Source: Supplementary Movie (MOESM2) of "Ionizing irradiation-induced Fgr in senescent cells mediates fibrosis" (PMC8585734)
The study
The authors irradiate a mesenchymal stem cell (bone marrow stromal) line derived from tdTOMp16+ mice, sort cells by the red reporter, and study senescence after radiation and its possible relation to lung fibrosis.

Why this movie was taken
It is part of the basic description of the irradiated cultures, following live cells over days after a single 5 Gy dose. One p16 allele carries tdTomato in exon 1, so red fluorescence reports p16 expression, used here as a senescence marker; the other allele is intact. Single panel: a transmitted-light view with red fluorescence overlaid; the blue-purple tint is not explained. The field is 0.65 x 0.65 mm, scale bar 200 µm. The printed clock reads 3 d 0 h in the first usable frame and 7 d 0 h in the last; the text describes a period of 9 days. Whether the clock counts from irradiation, and the frame interval, are not stated.

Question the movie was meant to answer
Does reporter fluorescence in individual cells change over days after irradiation, and do cell shape, movement or division change?

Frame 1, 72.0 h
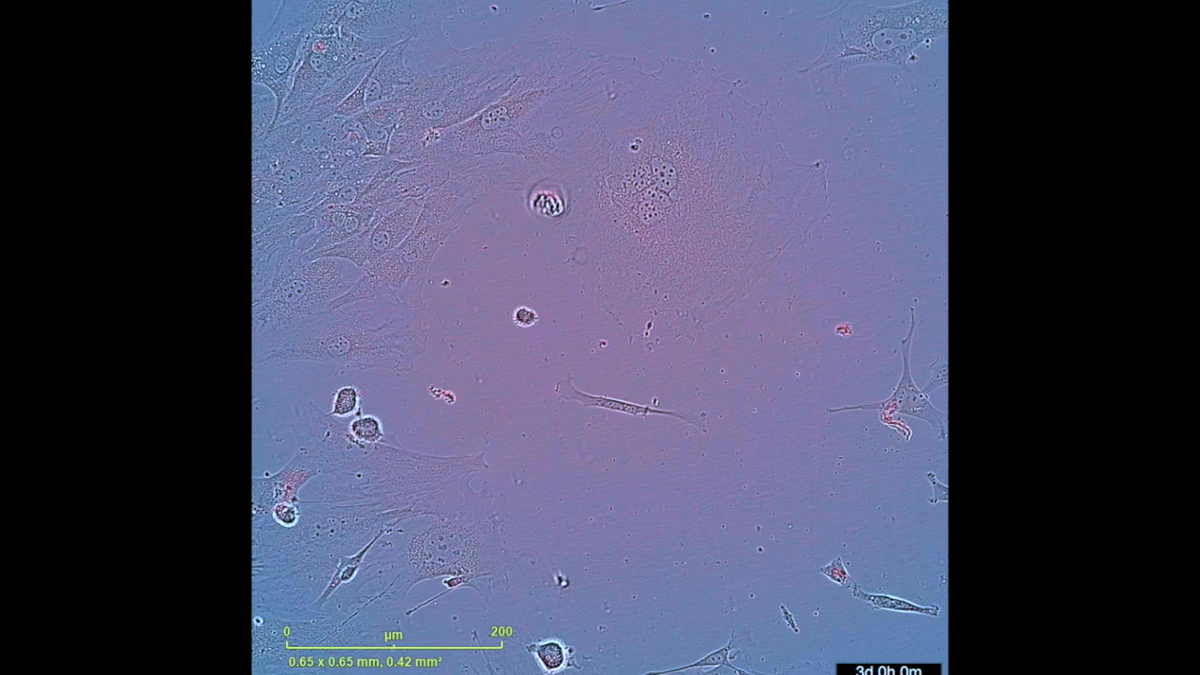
These are adherent bone marrow stromal cells, which normally crawl as spindles, spread on the substrate and divide. A 5 Gy dose breaks their DNA; in other irradiated cells, p53 and p21 halt the cycle early, and p16, rising over days, can hold the arrest by inhibiting CDK4/6 and keeping Rb active. Here tdTomato reports activity of one p16 locus while the other allele can still make p16. Because tdTomato is long-lived, brightness should reflect accumulated expression. The movie asks whether single cells gain it as their shape, movement and division change.

At 3 d the population is already mixed. Slender spindle cells sit on open substrate, while broad, thin cells with large nuclei and prominent nucleoli overlap in a sheet on one flank. One giant cell, spread over roughly 200 µm, holds a cluster of several nuclei or nuclear lobes, probably from failed mitosis or cytokinesis after damage, though fusion is possible. Its perinuclear, granular cytoplasm carries faint red signal, but a similar haze over cell-free substrate makes weak p16 expression uncertain. The strongest red marks clumped debris and a few small cells, where autofluorescence may contribute. Several rounded, refractile cells could be dividing, detaching or dying; one frame cannot decide.

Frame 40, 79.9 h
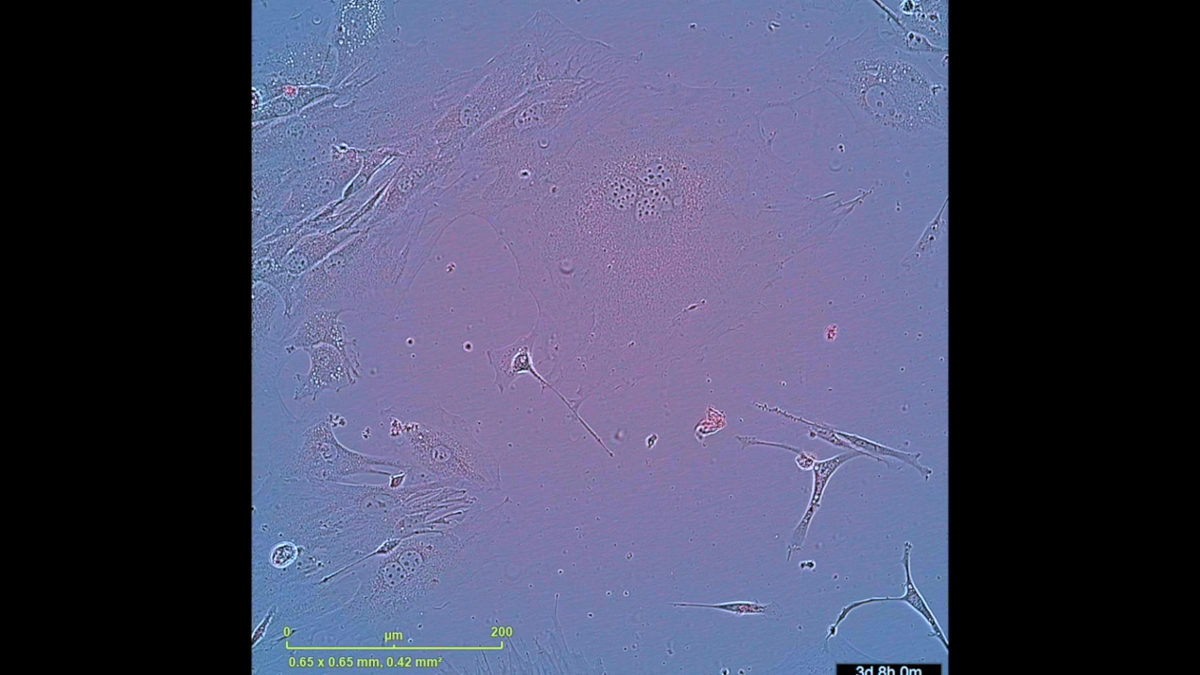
At least one cell in this culture, and probably two, is still dividing. Two refractile cells lying side by side at 3 d 0 h are replaced by two flat, nucleated cells at 3 d 2 h, as freshly separated daughters would be, although plain respreading would look alike. Then, beside the sheet, a smooth, refractile round cell at 3 d 6 h is replaced two hours later by two similar, granular cells lying side by side and already flattening. Mitotic rounding, cytokinesis and respreading fit best, although division itself falls between the images. If so, cycle arrest is absent, incomplete or not yet established, so rounding here is not always death.

The giant cell keeps its clustered nuclei and stays put, with no sign of division. A broad cell lower down now clearly shows two nuclei, as failed cytokinesis or fusion would leave. Slender cells, by contrast, keep crawling: the central one now has a broad lamella toward the sheet and a long tail behind, probably actin-driven advance ahead of slow rear detachment.

tdTomato has not clearly risen in any traceable cell. The strongest red is still in clumps, one now resting on a flattened cell's edge.

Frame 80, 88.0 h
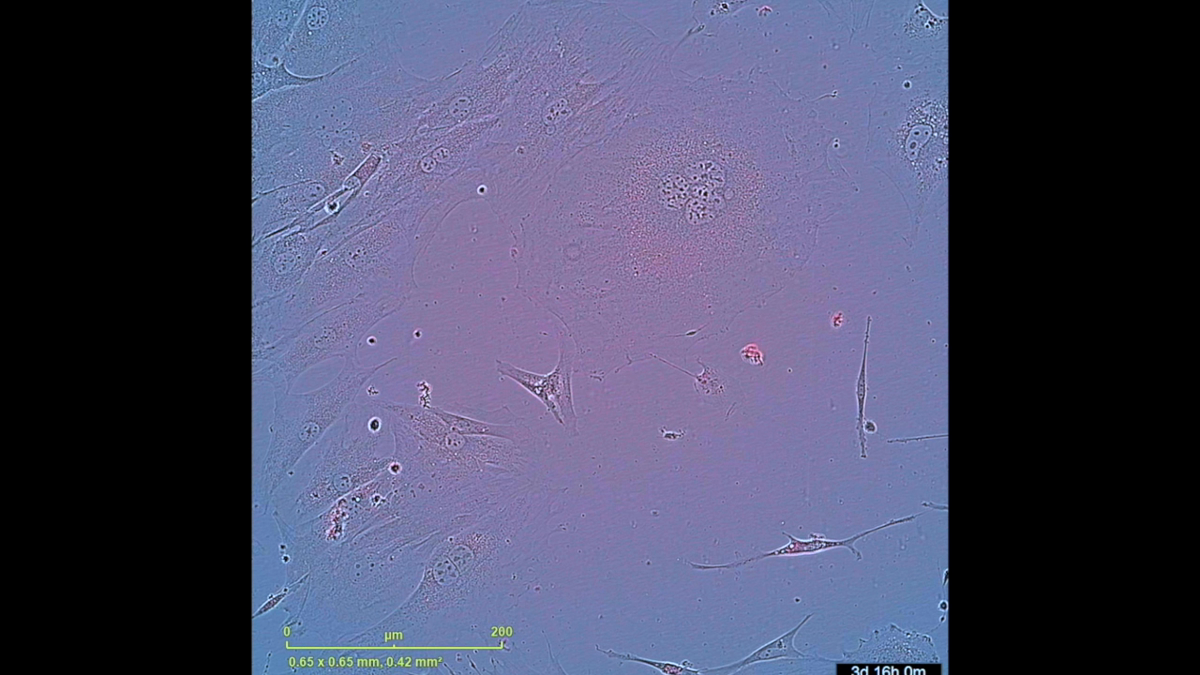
A second kind of cell, a slender crawler, has probably divided, so damage has not stopped every cell cycle here. It gives way to a round, refractile cell at almost the same spot by 3 d 14 h. By 3 d 16 h two elongated, respreading bodies meet there in a V, as sister cells would after mitotic rounding and cytokinesis. The split itself is unseen, and a single cell respreading into a forked shape remains possible. The earlier granular pair spreads into two flat, nucleated cells by 3 d 10-12 h, which makes division the better reading there.

The giant cell now moves: its nuclear cluster has shifted roughly 40 µm relative to the substrate in eight hours. Its three or four large nuclei look coarser inside by 3 d 16 h, with irregular dark bodies in place of round nucleoli; condensing chromatin is a possible reason. Red perinuclear granules shifted with the nuclei, so some signal belongs to the cell, though tdTomato and lysosomal autofluorescence cannot be separated. Distinct red also fills the body of one slender cell, but its history is untraceable, so this is no proof of p16 induction.

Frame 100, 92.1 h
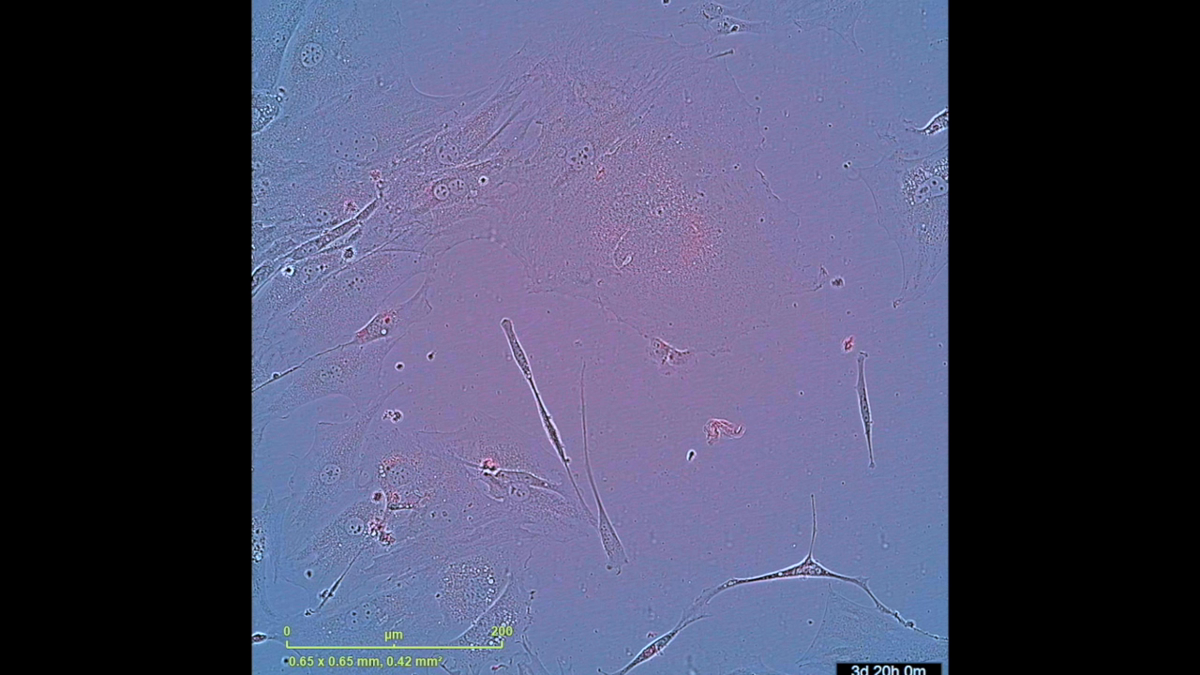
The giant cell has just gone through a dramatic contraction and respread, probably an attempt at mitosis by a multinucleated cell. Spread at 3 d 16 h, it is replaced at 3 d 18 h by two thick, refractile bodies joined at a narrow neck and fringed with retraction fibres; by 3 d 20 h a broad granular sheet covers the area again. Survival and rapid respreading argue against death. Chromosome segregation is not visible, so cytokinesis, a failed cleavage or a transient loss of adhesion all remain possible. The old nuclear cluster is no longer distinct, and one cell cannot be told from two overlapping daughters.

The contracted bodies look redder, but the red summed over them is no more than the spread cell carried before. Rounding therefore concentrated existing fluorescence along the light path, and red is diffuse and patchy again after spreading, so this is no evidence of p16 induction.

The V-shaped pair has resolved into two slender, migrating cells, strengthening the division reading.

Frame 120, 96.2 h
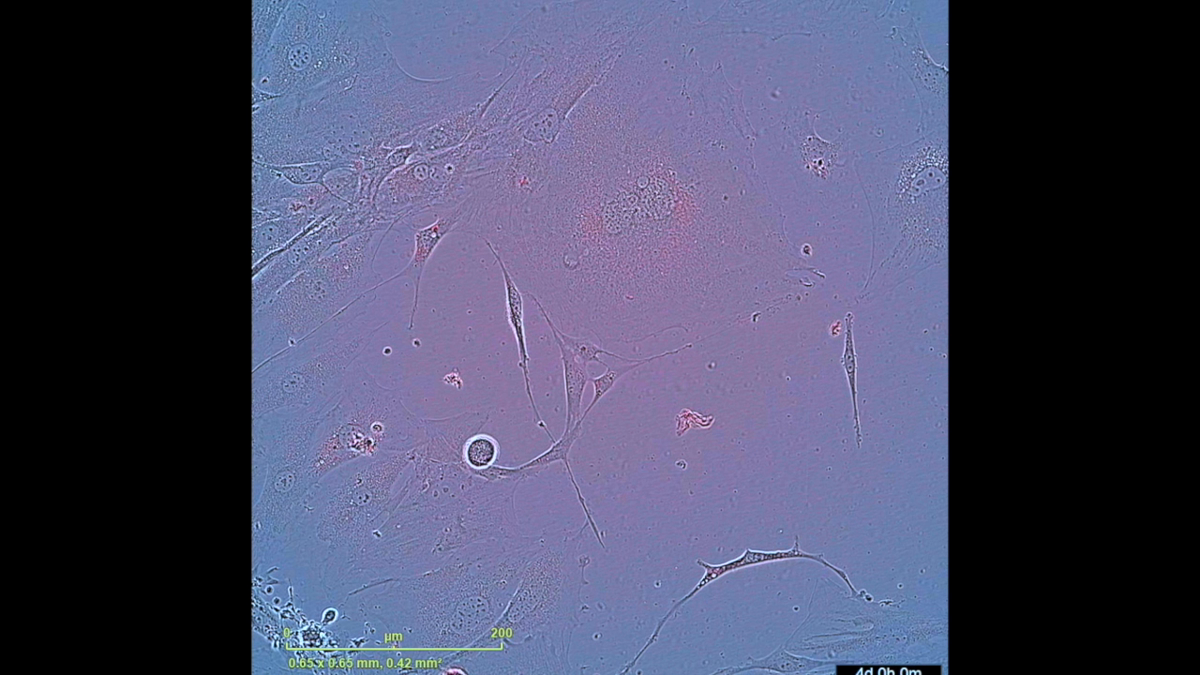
The giant cell has most likely tried and failed to divide, leaving one cell with many nuclei. By 3 d 22 h a dense cluster of rounded, nucleus-like bodies has reappeared at its centre, and at 4 d 0 h they are crowded inside a single, very broad sheet with no visible boundary between daughters. They are smaller and more numerous than the three or four large nuclei that it had before contracting. Nuclear envelopes re-forming around missegregated chromosomes after mitotic slippage or failed cytokinesis would produce this, and a temporary loss of adhesion alone, with old nuclei merely hidden and regrouped, would not readily do so. Chromosomes themselves were never resolved.

Red flanks this nuclear cluster, as if organelles or reporter had gathered around it again, without a convincing rise. A small red-granular cell beside the sheet keeps its signal while extending a new process, so the signal does not go with immobility.

Beside a slender cell, another cell has rounded up smoothly since 3 d 22 h, either entering mitosis or detaching. Slender cells now touch through long processes, including two small bodies extending from the giant cell's margin.

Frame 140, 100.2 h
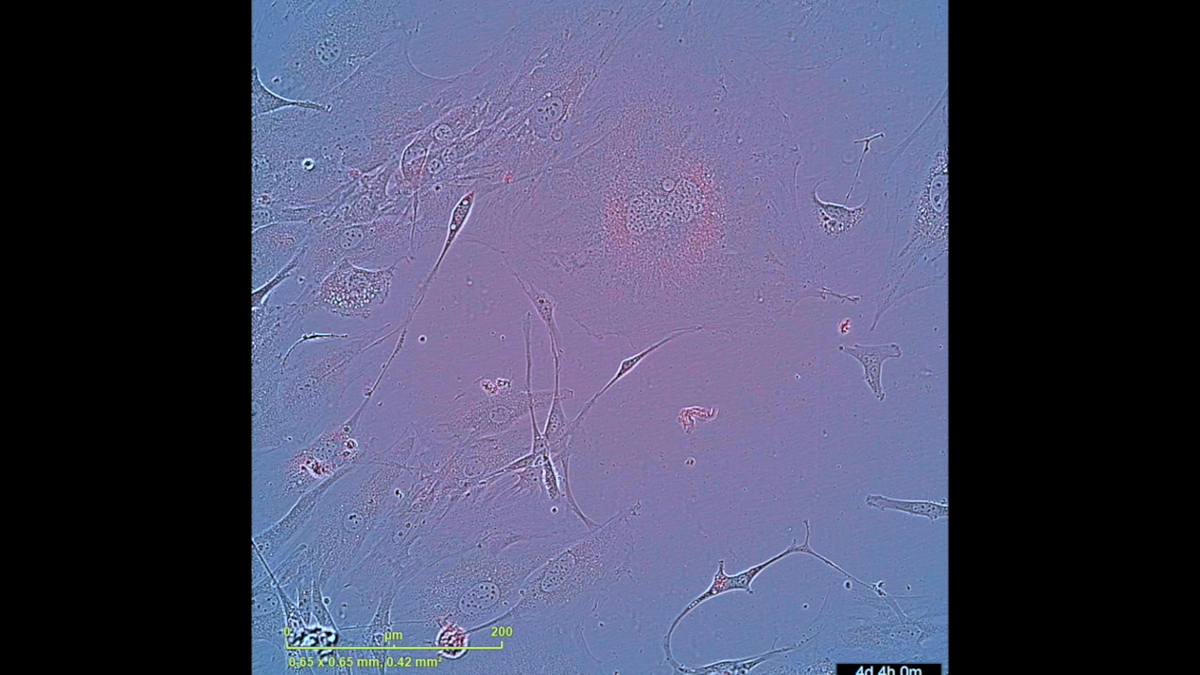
The giant cell looks more convincingly like one that separated chromosomes but failed to complete cytokinesis. By 4 d 4 h its rounded nuclei, many with visible nucleoli, form two neighbouring groups within one broad sheet, with no boundary between them. This fits the two-bodied contraction seen earlier, although passive regrouping of old nuclei remains possible.

The round cell beside the slender cell respread rather than died: a granular, flattening patch replaces it at 4 d 2 h, and two flat, nucleated cells lie there at 4 d 4 h, probably daughters. Another cell by the sheet is round at 4 d 2 h, then spreads into one coarsely granular cell; completed division cannot be established. The isolated spindle likewise contracts into a blebbed cluster and respreads as a three-cornered cell, so contraction is not simply death here.

The small red-granular cell moves along the sheet as a spindle, apparently trailing a very long, thin process. Its signal persists without clear gain, and red still flanks the giant cell's nuclei, giving no convincing p16 induction.

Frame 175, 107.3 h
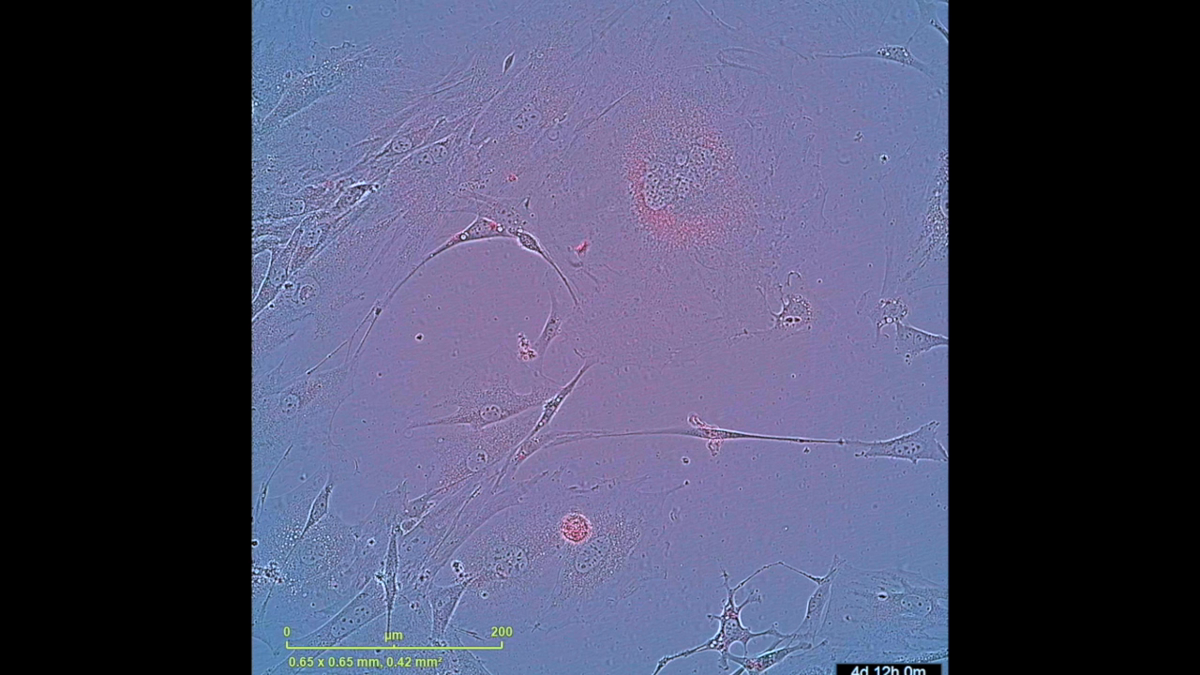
The giant cell remains one multinucleated cell, and its nuclei are probably gathered by the cytoskeleton. The two groups seen at 4 d 4 h are a single compact cluster by 4 d 10 h, so grouping alone is weaker evidence for chromosome separation than my last note implied. Red now forms a clearer crescent around the nuclei, and not only by gathering: summed over the cell, above the local haze, it is about double its level on day 3, when even the fully contracted cell held less. Reporter or autofluorescent lysosomes could supply the gain.

Slender cells remain motile. The small red-granular cell becomes three-cornered, then arches along the giant cell's margin by 4 d 12 h, keeping its signal without clear gain. Others stretch into a very long strand across open substrate, running through a red clump already there, so that red need not be their own p16 expression.

Flat cells keep rounding up. A refractile touching pair at the sheet's outer edge at 4 d 6 h, perhaps late cytokinesis, is gone two hours later. One flat cell is a smooth sphere at 4 d 8 h and granular, flattening cytoplasm at 4 d 10 h; another is a sphere at 4 d 10 h, with similar cytoplasm at its site at 4 d 12 h. Both probably respread, but no daughter pairs can be assigned.

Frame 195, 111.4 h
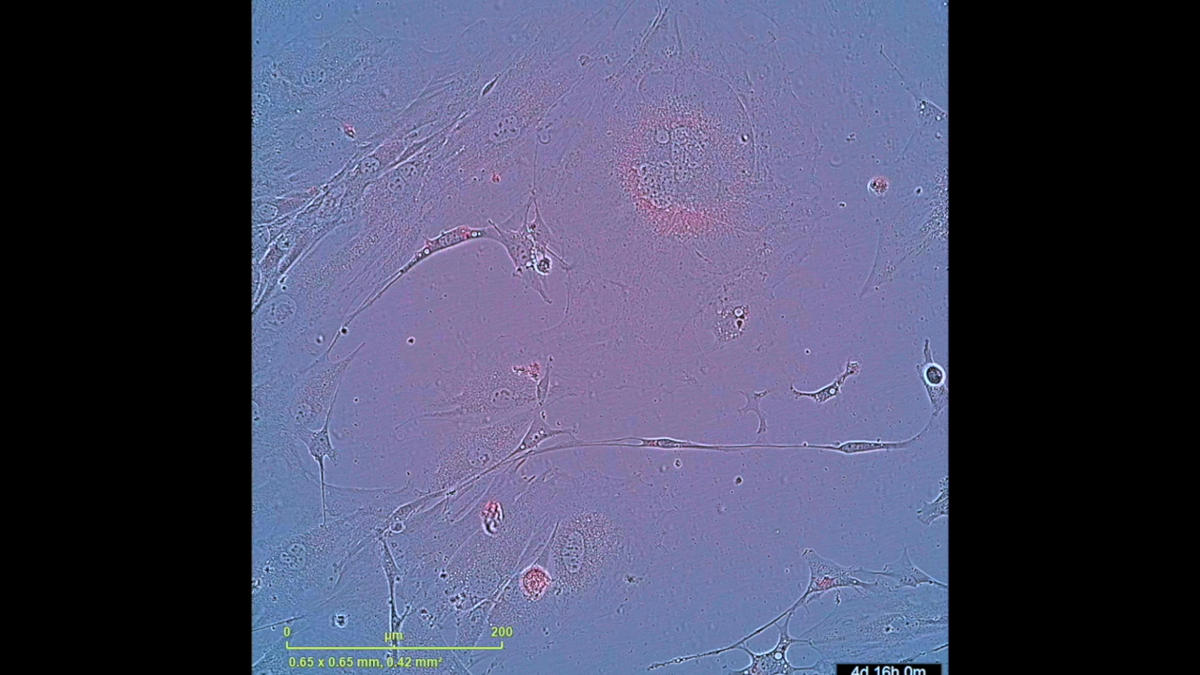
Much of the strongest red is carried by loose material rather than by cells activating p16. The clump on the long strand is gone from it by 4 d 14 h, and the two slender bodies then strung along the strand are nearly red-free. This supports my caution about that signal. The speckled red sphere also shifts across its flat neighbour, as loosely attached debris or a dead cell would.

The arched cell retains red granules in its body after another clump touches its margin and leaves, so some signal is internal. Its slender neighbour contracts at 4 d 14 h and by 4 d 16 h is replaced by spread, multipointed cytoplasm beside a small refractile body. That could be respreading, with or without division. A smooth round cell has also appeared at the strand's far end, either entering mitosis or detaching.

The giant cell's nuclei remain in one loosely packed group. Its red perinuclear ring is fuller and, summed over the cell, stays at about twice the day 3 level although the haze at its position has not grown. The ring is granular and avoids the broad outer cytoplasm, which suits lysosomes or other organelles as well as it suits tdTomato, so p16 induction is possible but not shown.

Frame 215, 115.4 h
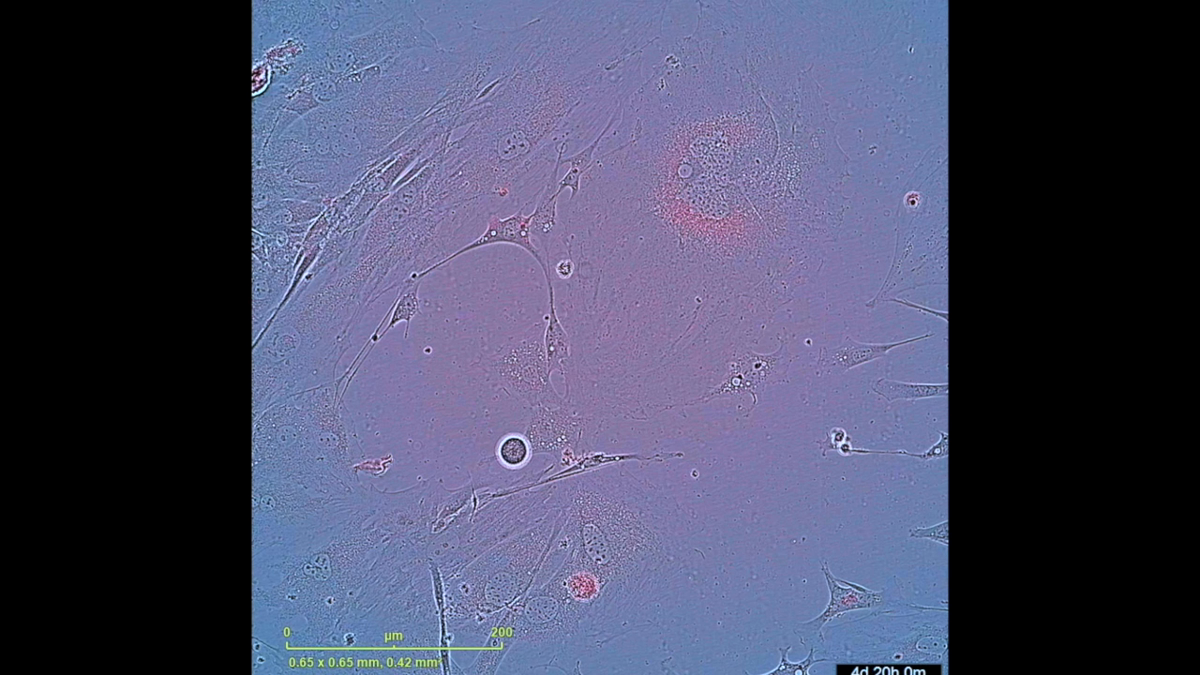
Proliferation has not stopped: a broad, flat stromal cell has probably entered mitosis. One of two flat granular cells above the slender-cell strand is replaced by 4 d 18 h by a large, smooth, refractile sphere, which stays round and unblebbed at 4 d 20 h. Two hours is long for a normal mitosis, so damaged chromosomes may be holding the spindle checkpoint, though detachment remains possible. Its flat neighbour, with one visible nucleus at 4 d 18 h, gives way to two granular patches, perhaps daughters, but no division is seen.

The long strand was temporary contact between motile cells: by 4 d 20 h it has parted, leaving a slender cell on one side and a contracted, beaded one on the other. The arched cell becomes three-cornered, keeping its red granules without clear gain.

The giant cell's nuclei stay clustered, with red concentrated along one flank. Its summed red holds at about twice the day 3 level, so the shift to one flank is redistribution on top of an earlier gain.

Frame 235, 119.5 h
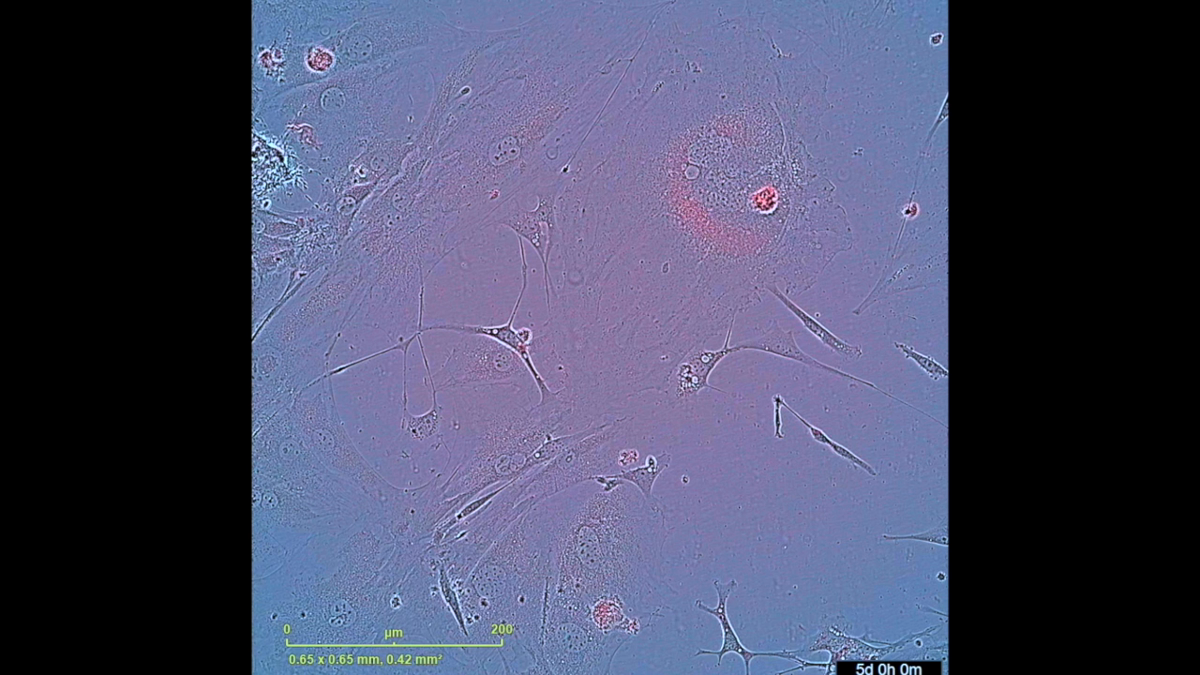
A cell that rounded for at least two hours has probably left mitosis without dividing. The smooth sphere is gone by 4 d 22 h, replaced by coarsely granular, flattening cytoplasm, and at 5 d 0 h one flat cell at its site holds two adjacent nuclei. Mitotic exit with failed cytokinesis would leave this, and a long, damage-delayed mitosis would favour it; other flat cells nearby make the identity probable rather than certain. The two granular patches from its neighbour have become separate flat, single-nucleated cells by 4 d 22 h, so that neighbour probably did divide.

The giant cell keeps its clustered nuclei and red perinuclear crescent. The intense red clump now over its nuclear region lay beyond its margin at 4 d 22 h, so it is more likely debris or a dead cell than local p16 induction. The red sphere on the lower flat cell has become ragged, favouring a disintegrating dead cell.

Slender cells keep remodelling. The arched cell shortens its body and moves onto open substrate on long, branched processes, retaining its red granules without clear gain. A rough refractile mass has appeared in the sheet, either a collapsing cell or settled debris.

